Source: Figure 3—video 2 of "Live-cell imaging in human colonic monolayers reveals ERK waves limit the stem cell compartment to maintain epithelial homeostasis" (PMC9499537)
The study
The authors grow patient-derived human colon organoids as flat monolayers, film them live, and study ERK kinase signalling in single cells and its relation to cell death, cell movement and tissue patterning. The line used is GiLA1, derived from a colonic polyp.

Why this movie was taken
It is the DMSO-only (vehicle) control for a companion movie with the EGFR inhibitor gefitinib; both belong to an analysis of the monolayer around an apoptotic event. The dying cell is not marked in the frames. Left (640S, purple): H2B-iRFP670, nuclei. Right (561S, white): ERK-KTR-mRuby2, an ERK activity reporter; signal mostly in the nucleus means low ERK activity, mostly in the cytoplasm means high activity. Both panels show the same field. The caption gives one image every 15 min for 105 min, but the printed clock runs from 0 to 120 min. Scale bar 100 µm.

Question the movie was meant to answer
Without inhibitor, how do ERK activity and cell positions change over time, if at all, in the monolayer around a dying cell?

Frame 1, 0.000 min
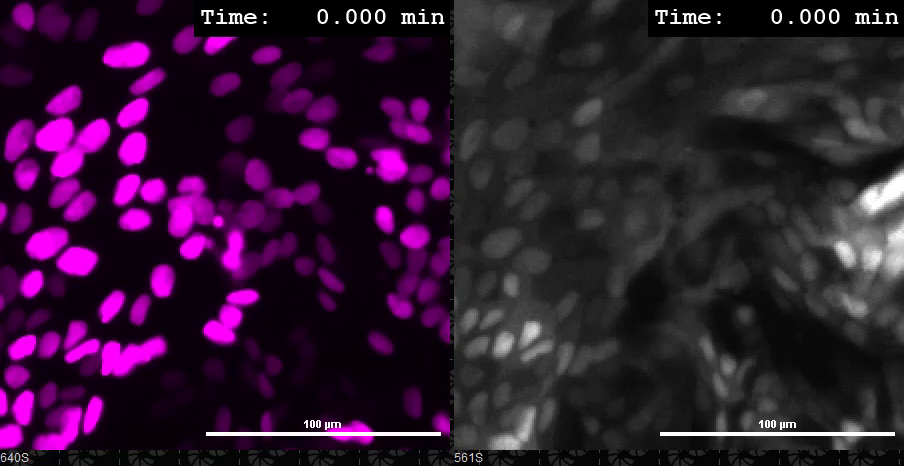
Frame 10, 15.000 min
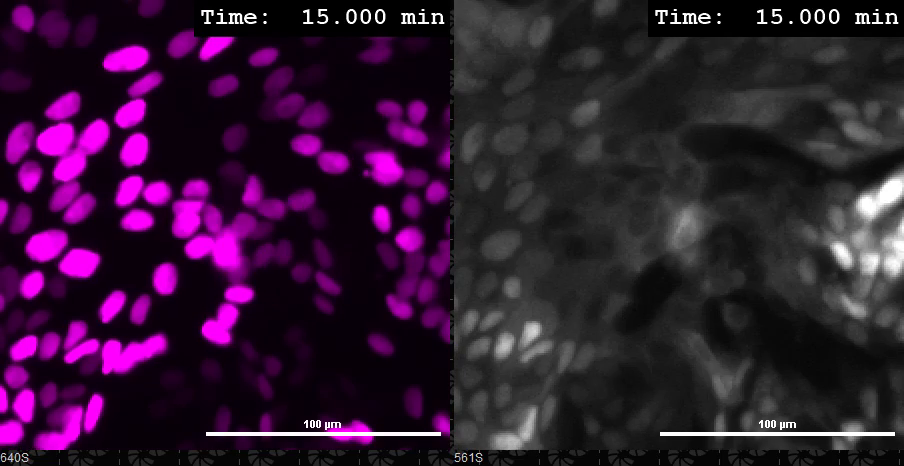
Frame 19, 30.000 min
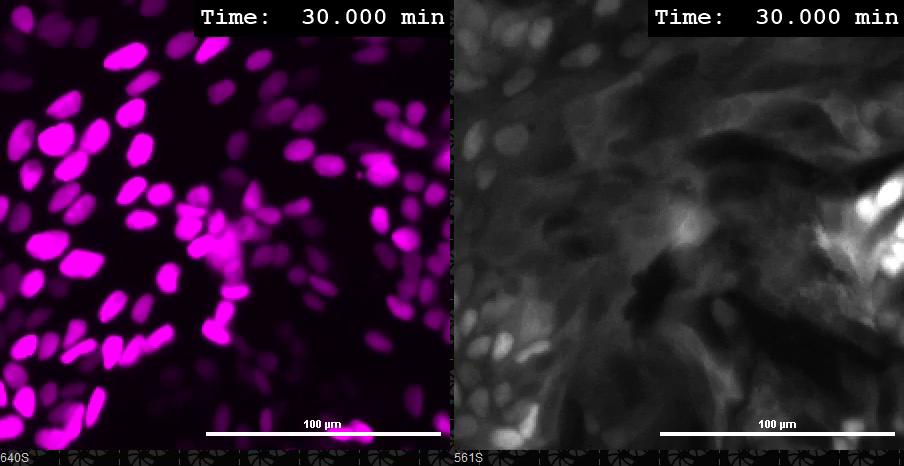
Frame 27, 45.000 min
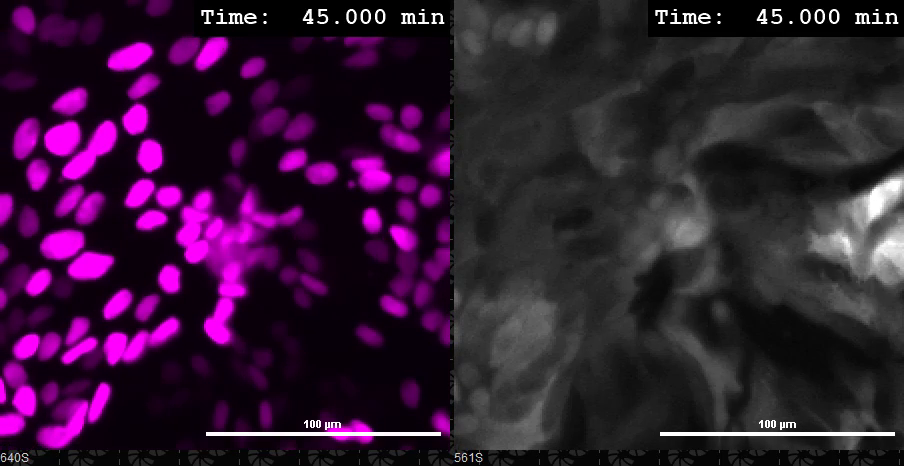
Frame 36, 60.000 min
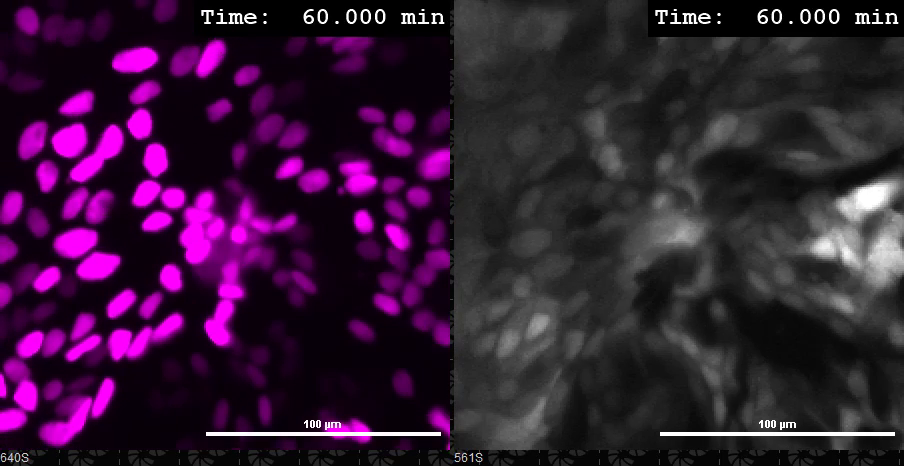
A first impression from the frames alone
One ERK pulse spreads outward from a probable death site to at least about 100 µm, with a trailing edge behind it. The frames show KTR leaving nuclei first near the centre (15 min), then across the mid-sheet (30 min), then in far groups (45-60 min). It returns to nuclei in the same centre-to-edge order by 75 min. Established knowledge: apoptosis-triggered ERK responses in other epithelia are usually described as reaching only the nearest few rows of neighbours. Inference: this range, many cell rows, points to an actively relayed signal or an unusually strong source. The front positions in the notes (about 50, 80 and 100 µm) are too coarse to separate relay from diffusion.

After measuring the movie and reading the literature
ERK pulse spreads outward from one monolayer focus
In one untreated human colon cell sheet, a half-hour pulse of ERK activity travels outward from one crowded spot through roughly nine rows of cells and then shuts off in much the same order, which matches the death-triggered wave the source paper already reports.

What cannot be tested comes first. This movie has no death marker and no image before the wave, so the death is inferred, and 15-minute sampling cannot separate relay from diffusion.

The reader did see a real wave, in one event. The file holds nine separate images 15 minutes apart. I outlined nuclei in the H2B channel, measured the ERK reporter in each nucleus and its surrounding ring, and followed 82 unsaturated cells throughout. At 15 minutes the reporter has left nuclei out to roughly 60-70 µm from the central clump. At 30 minutes the 70-85 µm cells are on, at 45 minutes the 85-105 µm cells, and at 60 minutes the outermost cells, while inner cells recover. Seventy-six of 82 cells pass the pulse threshold, up to 126 µm away near the field edge, about nine rows. That count uses the late baseline, which is lower than the start, so it may be generous; the median in each distance group from 25 µm outward still rises above its 0-minute value. Onset and shut-off follow distance (rho 0.85 and 0.76, 70 cells; shuffled onset at most 0.40), and onset does so in every quadrant. The best onset origin is the clump; the shut-off origin lies somewhat lower right. The pulse lasts about half an hour and moves at about 2.4 µm/min, and cells shift about 11 µm inward.

The gefitinib movie is flat by the same measure: 6 of 104 cells. It is one different field with an unmarked death. Untreated video 1 shows another expanding and recovering wave, and there the authors place an apoptotic cell at the focus. Here the crowded nuclear mass is only suggestive.

All of this is in the source paper. Figure 3C-G plots the radial wave, ordered onset and offset, declining duration, movement and its loss with EGFR inhibitor. The text gives 450 µm in 95 minutes, a supplement measures 185 waves, and the Discussion calls it long-distance signalling. A range of 100 µm is below what the authors state. Death-triggered ERK waves are also known in MCF10A cells.

The further inference, relay or an unusually strong source, is unsupported. Linear and distance-squared fits are about equally good, and in oncogene-driven waves the sheddase was needed only in sending cells.

One side note deserves a query to the authors: nuclei measure 7.8-10.2 µm by the bar in four movies but 22.6 µm in video 1. I cannot verify the calibration.

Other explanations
1. Cell-to-cell relay versus release from one source plus diffusion: cannot tell. Rise times fit distance squared slightly better than linear (RSS 3798 vs 4283); fall times fit linear slightly better (4233 vs 4283). Long range alone does not prove relay. In Aikin et al., ADAM17 was needed in the sending cells, not the neighbours, for oncogene-driven waves. About 0.5 each.
2. Focus, bleaching, display or drift artefact: rejected, <0.02. The C/N ratio is local, events are ordered in all four quadrants, nuclei converge rather than drift, and the same pipeline is flat with gefitinib. Mean KTR intensity rises only slowly (43.6 to 52.1).
3. Mechanical contraction or wound-like pulling as the trigger, not death: about 0.1. Inward movement follows or accompanies ERK and the paper reports that ERK precedes movement. Sampling is too coarse to exclude it, and the central crowding would look the same.
4. Several independent pulses that look like a wave: <0.03, given the rank order in 70 cells and one mapped onset origin.

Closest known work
Nearest: PMC9499537 (source, opened): same phenomenon and this very movie, with a larger stated range. Nothing in the observation is left as new.
PMC11308913 (opened, passages): apoptosis-induced radial ERK waves in MCF10A, through MMP and EGFR, citing Gagliardi et al.; same phenomenon, different cells.
PMC7498266 (Aikin 2020, opened, passages): spontaneous death also followed by ERK waves in MCF10A; for oncogene-driven waves ADAM17 is needed in senders, not neighbours. Range in cell rows not found in the passages.
PMC7781602 (opened, passages): theory of diffusive relays; general, not about ERK waves in the passages read.
PMC8548211 (abstract only): EGFR ligands in collective-migration ERK waves.
Gagliardi 2021 was not found in the searches, so the reader's 'nearest few rows' claim was not checked.

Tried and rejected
Relay versus diffusion by fitting arrival time to distance and distance squared: undecided. Random origins: a third of trial origins also give rho >0.5 because the field is small, though the onset maximum sits on the central clump. Row count: sorted nearest-neighbour spacings are 10, 13 and 17 µm here, so 126 µm is roughly 7-12 rows, about 9. Fig 3 video 1: outline filling failed for the outline that reaches the image edge, so only three radii were used. Not run: a pulse count against the 0 min baseline, and a death marker test (none in the file).

